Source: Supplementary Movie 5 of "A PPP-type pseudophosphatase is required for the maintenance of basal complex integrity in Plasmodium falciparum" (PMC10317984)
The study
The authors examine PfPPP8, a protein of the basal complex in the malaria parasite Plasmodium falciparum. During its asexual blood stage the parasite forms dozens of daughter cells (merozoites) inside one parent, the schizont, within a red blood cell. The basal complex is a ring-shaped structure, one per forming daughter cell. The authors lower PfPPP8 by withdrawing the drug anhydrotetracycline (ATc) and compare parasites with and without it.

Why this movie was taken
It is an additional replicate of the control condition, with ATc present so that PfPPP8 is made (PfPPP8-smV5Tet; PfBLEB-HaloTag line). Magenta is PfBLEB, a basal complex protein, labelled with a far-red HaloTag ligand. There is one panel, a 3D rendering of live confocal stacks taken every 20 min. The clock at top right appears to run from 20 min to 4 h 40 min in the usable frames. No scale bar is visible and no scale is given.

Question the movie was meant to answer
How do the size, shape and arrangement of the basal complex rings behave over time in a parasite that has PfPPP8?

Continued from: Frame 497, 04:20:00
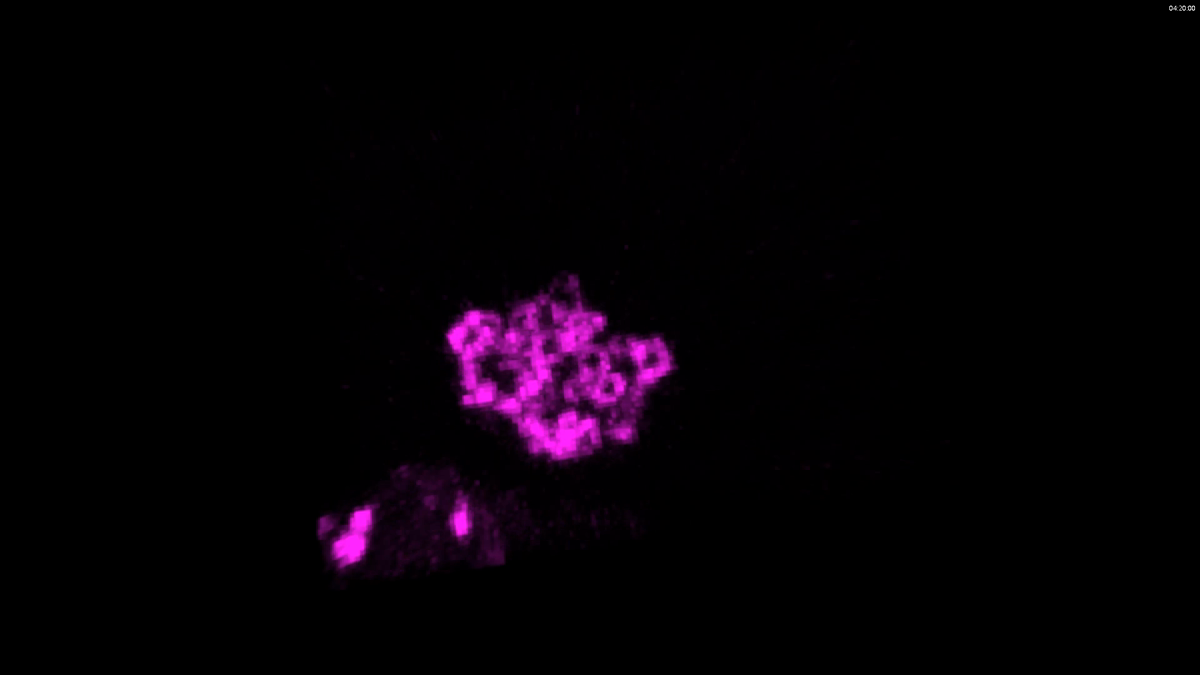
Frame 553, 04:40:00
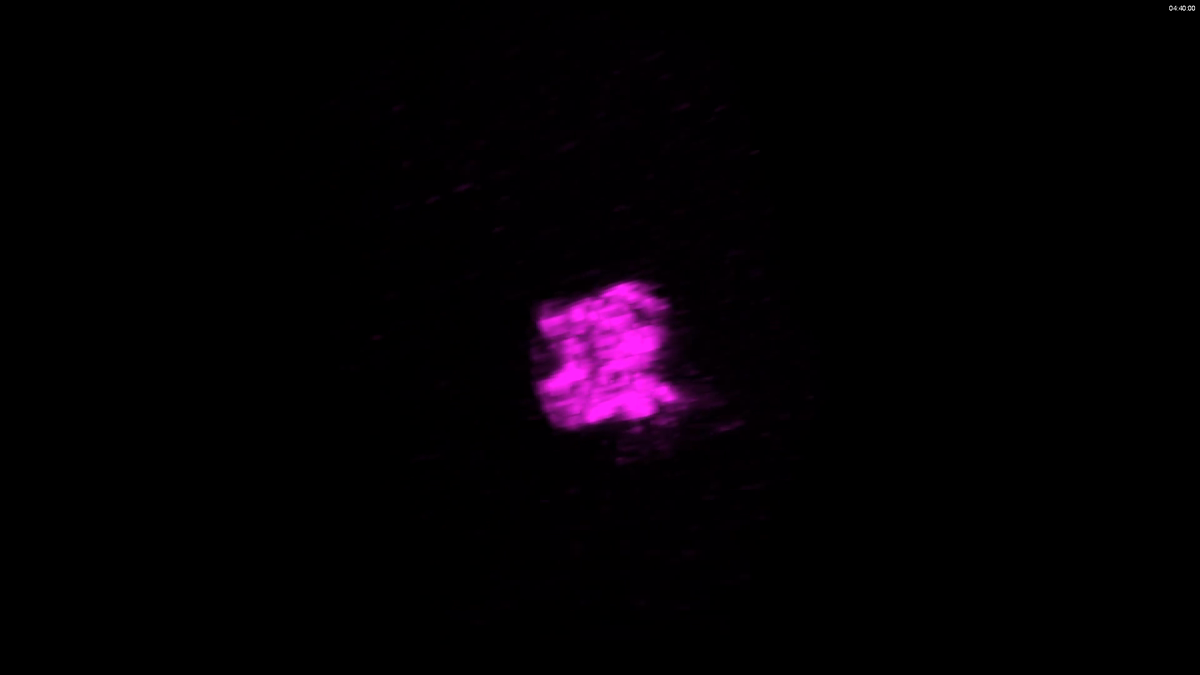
The daughters are still held together at 4 h 40 min: their PfBLEB complexes form one compact mass with no dispersal, so there is no sign of egress. Whether the rings remain open can't be judged, because this time point is seen nearly edge-on. The filled look is not evidence of closure, since the same streaking developed while the rendering turned at 4 h 20 min, when face-on rings were clearly open. Thin dark gaps still separate PfBLEB bands, as expected of stacked, tilted hoops.

At 4 h 20 min, the dense lower arc broke into slanted bands on turning, supporting overlapping complexes over a fused accumulation. At 4 h 40 min one flank again ends in a nearly straight edge, consistent with the end of the imaged stack, so some daughters may be unseen.

The neighbouring parasite's bright PfBLEB bodies drew together during the turn, as structures at different depths would. By 4 h 40 min only weak signal is distinct; the bodies are probably hidden behind the schizont, but real loss or movement remains possible.

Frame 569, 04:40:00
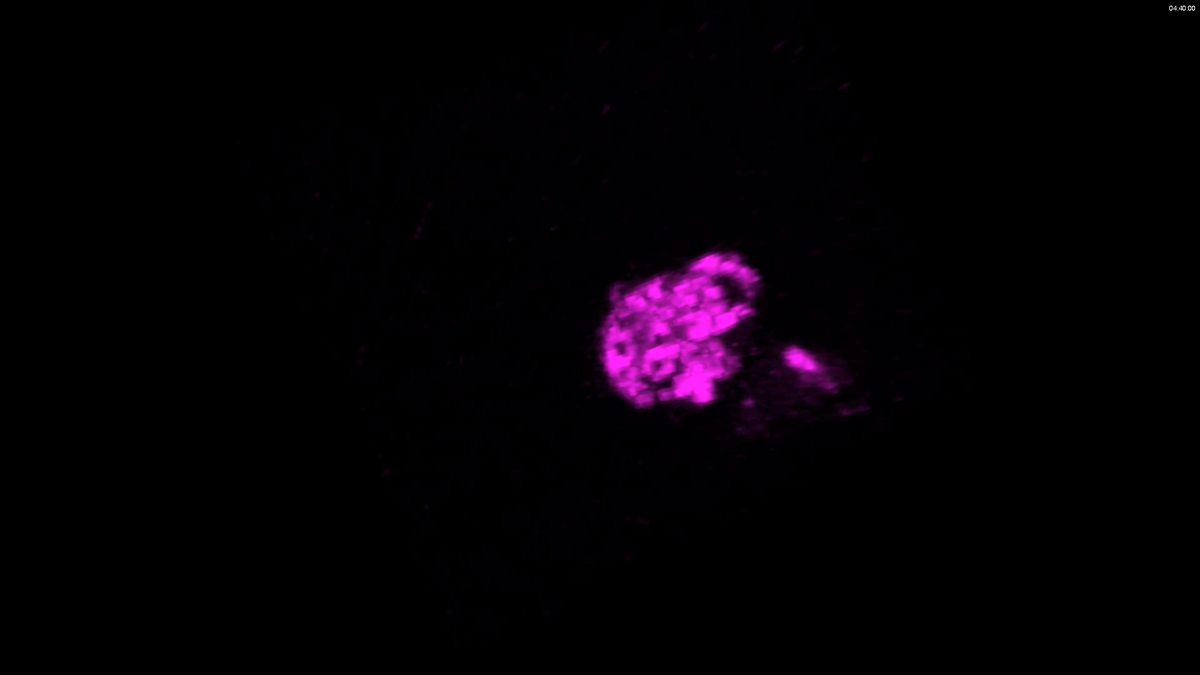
The parasite is still at 4 h 40 min and the rendering is only turning on toward a face-on view from the opposite side, but the turn now answers what the edge-on view could not: some basal complexes are still open. PfBLEB bands resolve into dark-centred rings, one near the rounded flank and another deeper in the lower half, so at least these daughters have not closed at their bases. Many other complexes remain too overlapped or tilted to judge.

At the far end of the upper lobe, a larger dark space clears inside a curved PfBLEB wall, thinner on its outer side. It is roughly one and a half times as wide as the clear rings, so it could be one wide basal complex or several daughters arched around a gap, and one view cannot decide. The straight flank becomes rounded, as a flat face seen first edge-on would, so stack truncation remains plausible.

The neighbouring parasite's bright PfBLEB body emerges from behind the schizont, confirming it was hidden, not lost. It stays filled and elongated, so its identity remains unclear.

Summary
A *P. falciparum* schizont builds many merozoites at once, each with a basal complex at the leading edge of its growing membrane scaffold. From other work, this ring widens until about 46 h after invasion and contracts in the final hours of segmentation (PMC11175456). In this PfPPP8-making control, PfBLEB marks crowded, dark-centred rings from the start, so segmentation was already under way. Clear rings stayed open, with no trend in diameter, to 4 h 20 min, and some were still open at 4 h 40 min. Filled, streaked views during turns of the rendering are tilt and axial blur, not closure. The rings surrounded a changing PfBLEB-poor space, with a deep cleft at 1 h 40 min to 2 h and a lobed outline at 4 h 20 min, so daughters shifted or the schizont rolled. The recording then runs to 8 h and shows the main event: from about 5 h the whole PfBLEB array contracts. With the view nearly fixed, its projected area falls by about half between 4 h 40 min and 8 h, PfBLEB becomes denser until about 7 h 20 min, and ring centres fill. By 8 h it has become several separate, filled patches in a faint PfBLEB halo. The patches stay clustered, so egress was not seen.

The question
With PfPPP8 present, the resolvable basal complexes are mostly round, continuous rings of similar size, packed side by side. They hold that size for over four hours, then contract broadly together over about three hours. Widening was not detected: clear face-on rings vary by about 15% without direction, though few could be sampled at each time point and rings could not be followed singly before contraction. Viewing side changes apparent size, because the same schizont looks smaller from one face than from the other at 1 h 40 min, so only views from the same side compare. The stack also cuts the schizont in depth, and no scale is given. The other PfPPP8-sufficient movie likewise ends in compact patches. In the two PfPPP8-deficient movies ring sizes look more uneven; one ends as strands, and the other still has large open loops late in its recording. These are single parasites, so this is a comparison, not proof.

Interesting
First, compact, filled PfBLEB bodies sit among open rings well before contraction, as at 40 min to 1 h, where one looks filled from both faces, and at 3 h 20 min. They could be tiny, lagging basal complexes or excess PfBLEB. A filled body also persists in one PfPPP8-deficient parasite, so such bodies are not unique to either condition. Super-resolution with a second basal complex marker would distinguish these.

Second, the neighbouring cell holds a changing set of PfBLEB spots in weak, diffuse signal through 8 h and does not contract with its neighbour. Timing therefore seems set within each parasite, but its stage is unknown and it is only partly imaged. DNA and inner membrane complex labels would test this.

Third, the large loop in the upper lobe at 4 h 40 min narrows by about a third by 7 h, keeping a thick ring wall, and is a filled patch at 8 h. One wide, late-closing basal complex now looks likelier than daughters around a gap, but confidence is moderate; a plasma membrane label would show how many daughters it encloses. The faint halo grows as the bright array shrinks, so some PfBLEB may leave the rings at the end of contraction, although blur and saturation limit this reading.

